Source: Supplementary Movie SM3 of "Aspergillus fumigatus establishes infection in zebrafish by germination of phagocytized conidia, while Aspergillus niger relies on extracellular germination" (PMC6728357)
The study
The authors inject conidia (spores) of Aspergillus fumigatus or Aspergillus niger into the hindbrain ventricle of living zebrafish embryos about 28-30 hours after fertilization. They compare how the two fungi develop in the host and how innate immune cells, macrophages and neutrophils, respond.

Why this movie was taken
It follows macrophages during the earlier hours of infection with wild-type A. fumigatus; a matching movie was made with A. niger. The embryo is Tg(mpeg1:EGFP), so macrophages are green. About 150 live conidia carrying a red fluorescent protein were injected, so the fungus is red. The fluorescence is overlaid on brightfield in a single panel. The embryo is anesthetized, embedded in agarose and filmed by confocal time-lapse with a 20x objective. The printed clock appears to be hours:minutes post infection, from 04:00 to 16:26. No scale bar is shown. White arrows seen late in the movie are added marks; the text does not explain them.

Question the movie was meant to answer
How do macrophages and injected conidia behave relative to each other over these hours, and does the form of the fungus change or stay the same?

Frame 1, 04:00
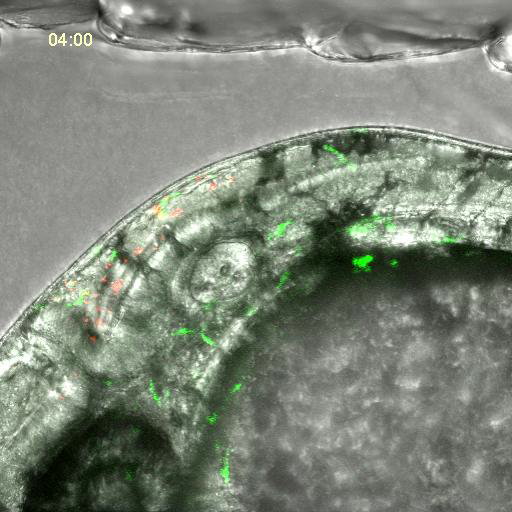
The zebrafish embryo at this age fights infection with innate cells alone, since adaptive immunity has not yet developed. Its primitive macrophages, marked by mpeg1:EGFP, arise early near the yolk, spread into the head and patrol the tissue, engulfing particles. Neutrophils are also present at this age but unlabelled here. The injected A. fumigatus conidia are dormant, walled spores; given water, nutrients and warmth they can swell, push out a germ tube and grow as invasive hyphae. Macrophages that engulf them may kill them, hold them dormant or shelter them, and the movie tests how the two partners behave over about twelve hours.

At four hours, the fungus is still confined mainly to the hindbrain region, dorsal and between the eye and the ear vesicle, as scattered dots and small clumps with no filaments, so no germination is evident. A few macrophages have already reached it: their signal overlaps or abuts conidia under the dorsal skin, which suggests early uptake, although overlap alone cannot separate engulfed spores from ones lying above or below the cell. Most macrophages remain elsewhere, elongated in the ventral head and along the yolk margin, with bright rounded ones over the yolk. Recruitment is therefore probably only partial, and these distant cells may simply be residents.

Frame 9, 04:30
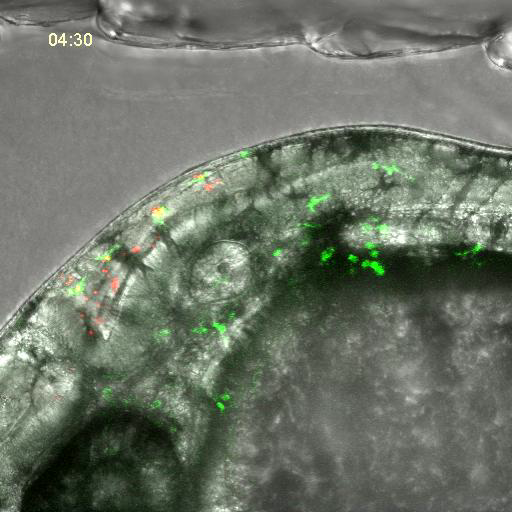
Macrophages at the hindbrain are engaging the conidia more closely, and one already seems to be carrying them, while those farther away crawl about without converging. Under the dorsal skin, the macrophage that already touched spores has drawn into a compact body with strongly overlapping fungal signal. From about 04:22 a second macrophage with fungal signal moves away from beside it, and by 04:30 it lies next to the rear conidia. Much of the overlap at the rear was therefore probably brought there rather than newly formed. Another overlapping cell lies farther forward. This fits phagocytosis, with actin-driven wrapping followed by enclosure in a phagosome, although uptake itself is not resolved. Many conidia still have no macrophage signal on them.

Elsewhere, the bright mass over the yolk has separated into several cells, so it was a cluster. A macrophage behind the ear moved dorsally and tailward, and a dorsal trunk cell also shifted tailward, neither toward the spores. This looks more like patrolling than long-range chemotaxis, probably because dormant conidia, whose hydrophobin and melanin coat masks β-glucan in other work, signal weakly. The fungus remains punctate, with no germ tubes visible.

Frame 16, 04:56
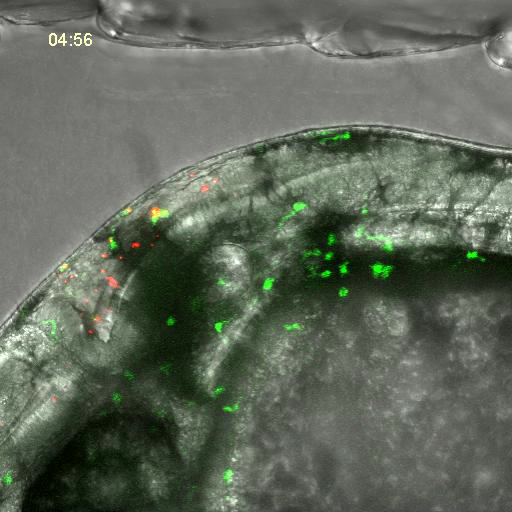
Macrophages in the hindbrain now seem to be moving with conidia, which strengthens the case for uptake. The macrophage at the rear of the infected area stretched out and travelled forward beneath the dorsal skin, past the compact spore-laden cell, and fungal signal appeared to move with it while uncovered conidia stayed behind. Chance overlap in depth would not be expected to persist through such a trip, so these spores are probably in phagosomes, although identity through crowded steps is not certain. Another macrophage crossed the deeper conidia, its overlap shifting as it went, consistent with sampling or collecting. The compact cell barely moved.

Outside the site, the trunk macrophage reversed its tailward course, climbed to the dorsal surface and spread beneath the skin, slightly nearer the head. Others dispersed over the yolk, so directed recruitment remains doubtful. Conidia remain punctate, without filaments; the dark patch over the head is a transient brightfield shadow, not tissue damage.

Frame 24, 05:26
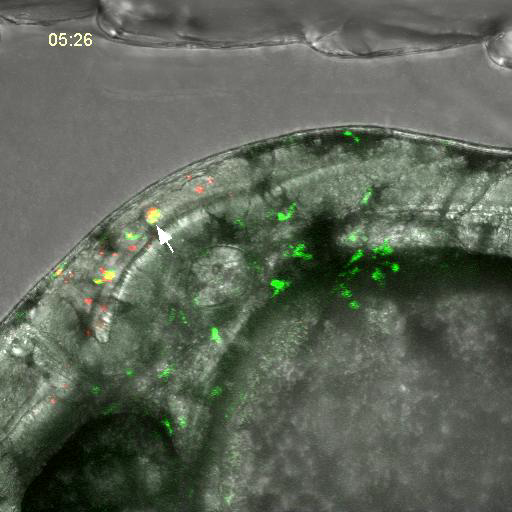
Macrophages are turning to the deeper hindbrain conidia while the spore-laden cell keeps its cargo. A deeper clump that had almost no macrophage signal now overlaps strongly with a macrophage. That cell is most likely a hindbrain macrophage that crawled in over the last quarter hour and began gathering spores, although overlap cannot show that the phagosomes have closed.

The compact macrophage, now marked by the added arrow, has hardly moved. Its signal and the fungal signal, largely side by side before, now coincide across one rounded body. This fits further wrapping of a spore clump, though rotation of the cell could look similar. The spores' fluorescence persists, so there is no sign yet of rapid digestion, which does not prove they are alive.

The rearmost conidia remain uncovered. Macrophages near the ear and yolk change shape and reshuffle without streaming toward the infection, so local cells still seem to do most of the work. The fungus shows no filaments.

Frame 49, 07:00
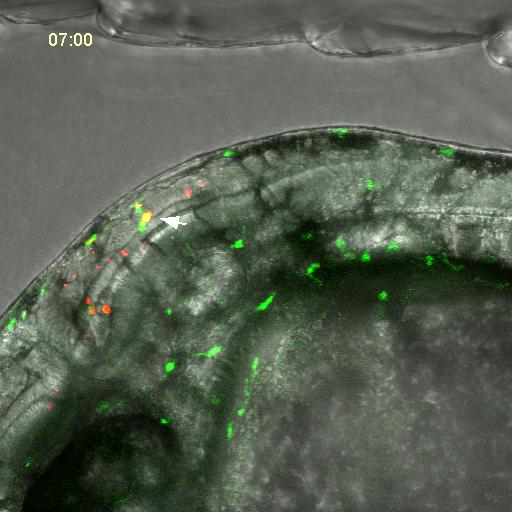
Macrophages keep carrying conidia about within the hindbrain without a visible influx of new cells, and fungal growth is still not apparent. The marked macrophage stays put for the whole interval. It elongates, and from about 06:45 macrophage signal extends from it toward the skin. A second spore-overlapping patch now sits beside it, either a process of the same cell or a neighbour exchanging or collecting spores.

At the deep forward site, the macrophage that reached the clump spends most of the next hour as a compact, strongly overlapping body that shifts back and forth with its cargo, still doing so at 06:41. From about 06:33 a second fungal clump, with little macrophage signal, comes into view beside it. Between 06:45 and 07:00 macrophage signal on these bodies rises and falls from one frame to the next. The weak overlap at 06:45 and 07:00 is therefore more likely a carrier slipping in and out of the imaged depth than a lasting release of spores.

Macrophage coverage of the hindbrain has hardly changed since the start, so recruitment is not yet evident, although one cell has edged toward the rear conidia, which remain uncovered. Cells over the yolk scatter along its margin. The clumps could hide swollen spores, but no filaments are visible.

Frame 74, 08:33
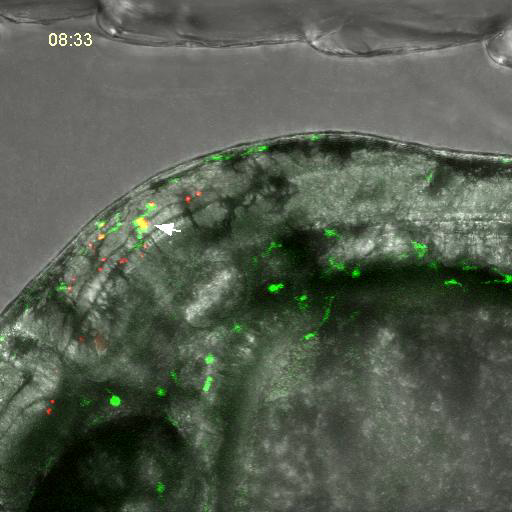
Macrophages are still sampling and gathering conidia around the hindbrain, but contact does not always end in uptake. A macrophage already carrying fungal signal reached the previously uncovered rear conidia at about 07:33, spread over both by 07:41 and had moved off by 07:52, leaving both spots where they were and uncovered. It may have failed to recognise them, or passed at another depth.

The marked macrophage keeps its cargo, compact at 08:03 and then surrounded by irregular macrophage signal that could be its own processes or arriving neighbours. Macrophage coverage of the hindbrain as a whole has not clearly risen, and cells near the ear and yolk still wander.

In the deep forward hindbrain, a spore-laden macrophage sits beside the bare clump until about 07:11 and then leaves its place there, so cargo and clump were separate bodies. The bare clump stays bright and almost still until about 08:00, then vanishes within one four-minute step. That is too abrupt for digestion and fits the clump being moved, or slipping out of focus; only a dim fungal patch remains deeper forward. The dark branching network behind the hindbrain lacks fungal fluorescence and is probably spreading melanophores, as expected at this age. The fungus remains punctate, with no visible hyphae.

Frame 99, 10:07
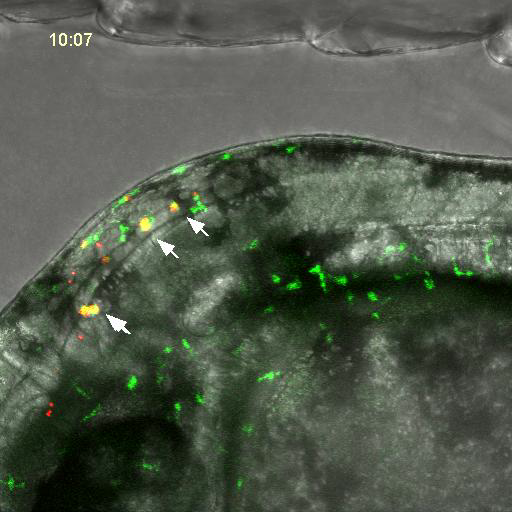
Macrophages are consolidating the scattered conidia into a few dense, cell-associated clusters, and more of them now occupy the hindbrain. The rear spores, ignored earlier, are now engaged: a macrophage extends toward them by 08:48, and by 09:03 a spore-laden cell sits beside them with one of the two exposed spots gone, probably taken up. At 09:52 macrophage signal bridges this cell and the long-marked carrier, then separates, so they may touch or exchange cargo, although transfer is not resolved. Another macrophage now abuts the remaining rear spot.

The deep forward clump brightens abruptly at 09:00, supporting movement in depth rather than killing. Macrophage signal on it comes and goes until about 09:30, then covers most of it from 09:56 as the fungal body enlarges, as expected if macrophages bring spores together or wrap the clump.

Two conidia near the eye remain untouched. Ventral macrophages still wander, but macrophage coverage of the hindbrain is rising toward twice its 08:00 level, faster than in the rest of the embryo, so recruitment has probably begun. No hyphae are visible; in other zebrafish work macrophages inhibit germination of spores they surround (PMC6091969), but killing is not shown here.

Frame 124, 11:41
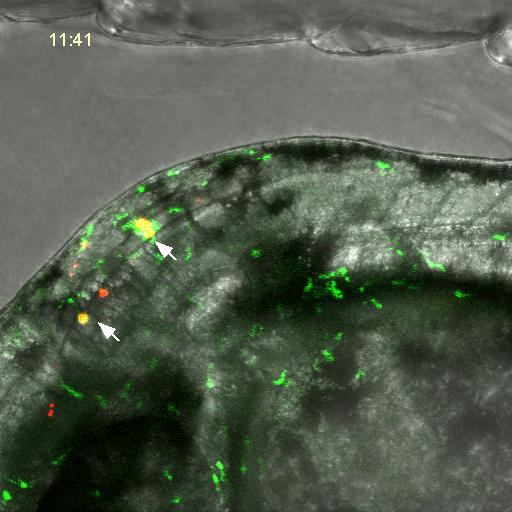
Spore-carrying macrophages in the dorsal hindbrain have come together into one large aggregate. At 10:22 two carriers and a third spore-bearing patch farther forward were still separate. By 10:37 both neighbours are gone from their places and the central fungal mass is larger, so they most likely joined it, by cell clustering, fusion or cargo transfer. Macrophage signal then thickens around the mass and by 11:26 radiates from it, probably because further cells have gathered, resembling the early granuloma-like clusters described around *A. fumigatus* in zebrafish. This is the clearest local recruitment so far. Merging explains the sudden enlargement better than growth, although swollen spores could hide inside.

The deep forward clump does the opposite. It splits by 10:22, and by 10:37 one part lacks macrophage signal while the other remains a compact, nearly immobile macrophage-associated body. This weakens the earlier picture of progressive wrapping: the host cell may have died, released spores or moved in depth. Conidia near the eye remain ignored, and no hyphae are visible.

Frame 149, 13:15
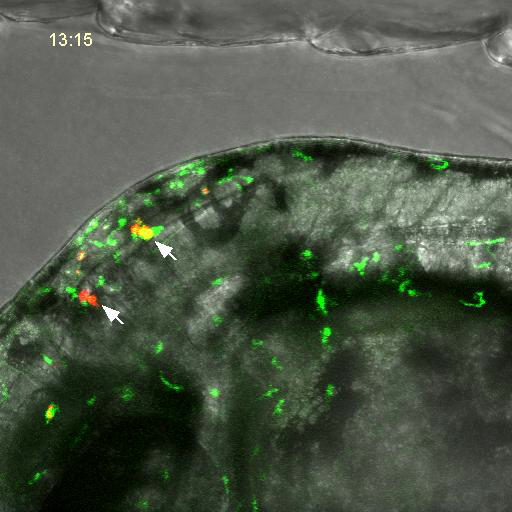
Macrophages are still gathering and relocating conidia, and they have finally found the spores near the eye. A macrophage reaches out to that long-ignored group at about 12:18, overlaps it clearly by 12:30 and still does at 13:15, so uptake is likely.

In the deep forward hindbrain, one spore body holds position while the other, bare at 11:41, regains macrophage signal from about 11:56 and drifts dorsally and back. Between 12:56 and 13:03 the two come together and touch. Conidia cannot crawl, so host cells probably carried them, which weakens my suggestion that the host cell there had died. Macrophage signal nearly disappears from both bodies as they meet, covers one strongly at 13:11 and is weak again at 13:15. Swings this fast suggest carriers moving in and out of the imaged depth rather than dying, although an unlabelled neutrophil could also take part.

The dorsal aggregate keeps a dense, spore-laden core, but the surrounding macrophage signal thins after 12:11, so some gathered cells were transient visitors. More macrophages now occupy the tissue beneath the hindbrain skin, supporting continued local recruitment. The core changes outline without extending filaments, suggesting rearrangement of cells and cargo; hidden swelling remains possible.

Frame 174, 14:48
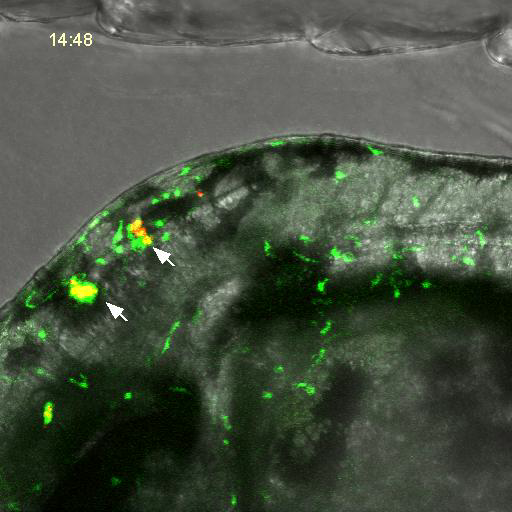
Macrophages have now built a second spore-laden cluster, in the deep forward hindbrain, where macrophage signal on the fungus had been coming and going. Within four minutes strong macrophage signal is back over one of the two touching spore bodies, and by 13:45 it covers almost all of both. At 14:00 two separate bodies each show a fungal core rimmed by macrophage signal. They rejoin by 14:18 and round up into one dense mass by 14:48. The small spore spots just dorsal to it disappear into the forming mass from about 13:37, so they were probably carried in. This pace fits macrophages arriving and clustering, or fusing, better than fungal growth, although carriers returning to focus could contribute.

The dorsal aggregate persists while macrophages around it come and go, so its core outlasts its visitors. The spores near the eye stay with a nearly stationary macrophage. The lone rear spot is touched repeatedly yet ends uncovered, so contact still does not guarantee uptake. No clear hyphae emerge, which fits containment but does not show killing or its cause.

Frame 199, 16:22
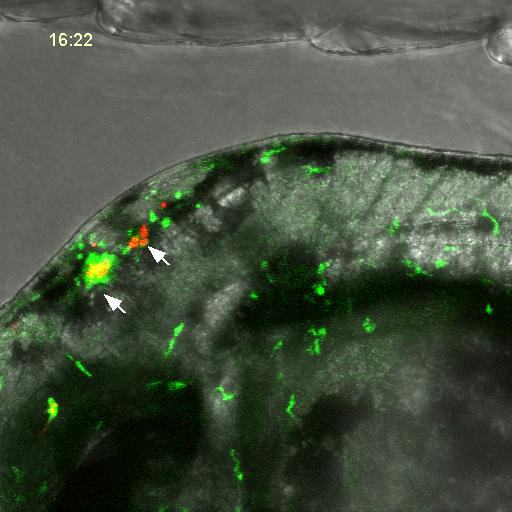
A fungal filament may be emerging beside the eye, while the spore clusters are still being reshaped by the cells around them. From about 15:00 a thin fungal streak extends from the near-eye macrophage, and it lengthens along one line until about 16:11, when it is roughly as long as the spore-laden body. Macrophage signal first lies along it, but the tip repeatedly reaches beyond that signal. Gradual, straight extension fits an early germ tube, although spore material drawn out in a cell process could look similar.

In the deep forward hindbrain, the macrophage cluster stretches, becomes two-lobed by 15:37, then rounds up closer to the dorsal aggregate by 16:22. At about 15:48 a small spore body separates from its forward edge, pauses, and after 16:07 is probably the body seen farther forward beneath the skin. Spores cannot crawl, so an unlabelled neutrophil or dim macrophage probably carries it; neutrophils can take up *A. fumigatus* conidia and pass them to macrophages in zebrafish (PMC6746390).

The dorsal aggregate loses macrophage overlap, most sharply between 16:14 and 16:22, leaving lobed, rounded spore clumps. Its carriers may have left, died or shifted in depth. The lone rear spot moves back and forth, then forward, with macrophage overlap appearing and disappearing, so it may be carried after all. Elsewhere the fungus stays compact.

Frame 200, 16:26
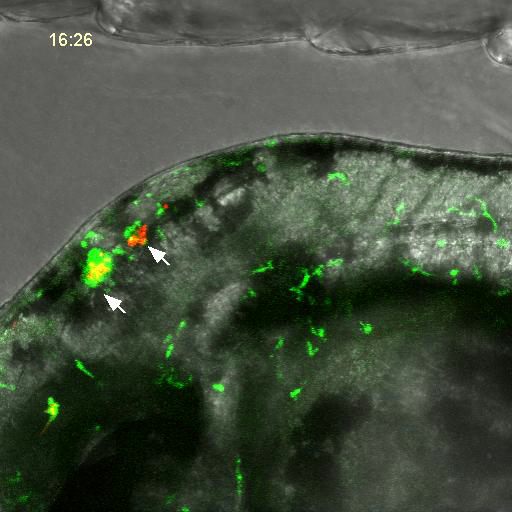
Macrophages are again close against the dorsal spore aggregate. Macrophage signal now caps its dorsal, forward side, while overlap with the core has hardly changed in four minutes and the rear side remains bare. Nearby cells probably crawled back or extended processes beside it, although a small depth shift could contribute. Another macrophage abuts the lone spore spot, which has barely moved.

The deep forward cluster keeps its fungal core inside a thick macrophage mass, changing outline but not dispersing. The fungal streak beside the near-eye macrophage persists along the same line with little macrophage signal on its outer part. After more than an hour of gradual extension, an early germ tube is the likelier reading, but one thin, faint structure does not prove it.

Over twelve hours, then, macrophages collected scattered conidia into shifting clusters, while the fungus stayed almost entirely compact. This does not yet show restraint by macrophages. In the companion movie of *A. fumigatus* in an embryo given Pu.1 knockdown to remove phagocytes, clear filaments also appear only at about 16:40. Slow germination by this fungus may explain much of its compact form here, and spore killing is not shown either.

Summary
Before adaptive immunity develops, macrophages and neutrophils must contain *A. fumigatus* conidia, which can otherwise germinate into invasive hyphae. At 04:00 the conidia lay scattered through the hindbrain and only a few macrophages touched them. From about 04:22 to 04:56 fungal signal travelled with a crawling macrophage, the best early evidence of uptake, and by 05:26 one compact spore-laden cell had formed. Nearby cells probably did most of the early collecting, because macrophage coverage of the hindbrain stayed flat until about 08:00. It then rose roughly fivefold by 14:30, while coverage elsewhere only about doubled, so local recruitment came later. Between 10:26 and 10:37 the dorsal carriers joined into one aggregate that drew in more macrophages by 11:26. A second cluster formed in the deep forward hindbrain between 13:00 and 14:48. Macrophages then moved on and off the dorsal aggregate while the deep cluster stayed thickly wrapped to 16:26. The fungus stayed fluorescent and almost entirely compact, except for one thin streak lengthening beside the eye from about 15:00.

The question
The movie answers much of it. Macrophages engage conidia, appear to carry them and gather them from scattered spots (04:00) into cell-associated clusters (05:26, 10:07) and then larger aggregates (11:26, 14:48). Contact is dynamic, and macrophage signal on a spore body can vanish and return within four minutes (13:03–13:18), so a bare frame does not show release. The fungus keeps a punctate or clumped form; enlarging masses are explained by visible merging better than by growth. The near-eye streak is probably one early germ tube. In the matching *A. niger* movie, hyphae are obvious by 13:18, so the two fungi differ clearly. In a Pu.1-knockdown embryo, however, *A. fumigatus* also forms clear filaments only at about 16:40, so its compactness here may largely reflect slow germination. In other zebrafish work macrophages do inhibit *A. fumigatus* germination (PMC6091969), but this movie cannot test that. Swelling inside clusters, true internalisation, spore viability and neutrophil involvement are unresolved.

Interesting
First, spores merge into shared clusters rather than staying in separate carriers (10:26–10:37, 13:30–14:48). This could be granuloma-like clustering, cell fusion or cargo transfer. I am confident of the merging, not of the mechanism. Membrane- and nucleus-labelled macrophages, or photoconverted single carriers, filmed in fast z-stacks would separate these.

Second, a spore body leaves the deep cluster at about 15:48 and appears to move forward without macrophage signal. A neutrophil could carry it: in the companion neutrophil movie, labelled neutrophils overlap *A. fumigatus* spores and swarm around them by 14:00, and neutrophils can hand conidia to macrophages (PMC6746390). A dim or out-of-focus macrophage remains possible. My confidence is moderate that it is carried, low for which cell. Filming neutrophils and macrophages together would test this.

Third, the fungal streak beside the near-eye macrophage lengthens for over an hour until it is about as long as the spore-laden body, and its tip lies beyond the macrophage signal. I favour a germ tube over spore material drawn out in a process, with moderate confidence. Longer, high-resolution imaging with a fungal cell-wall stain, with and without macrophages, would distinguish these and test macrophage control of germination.

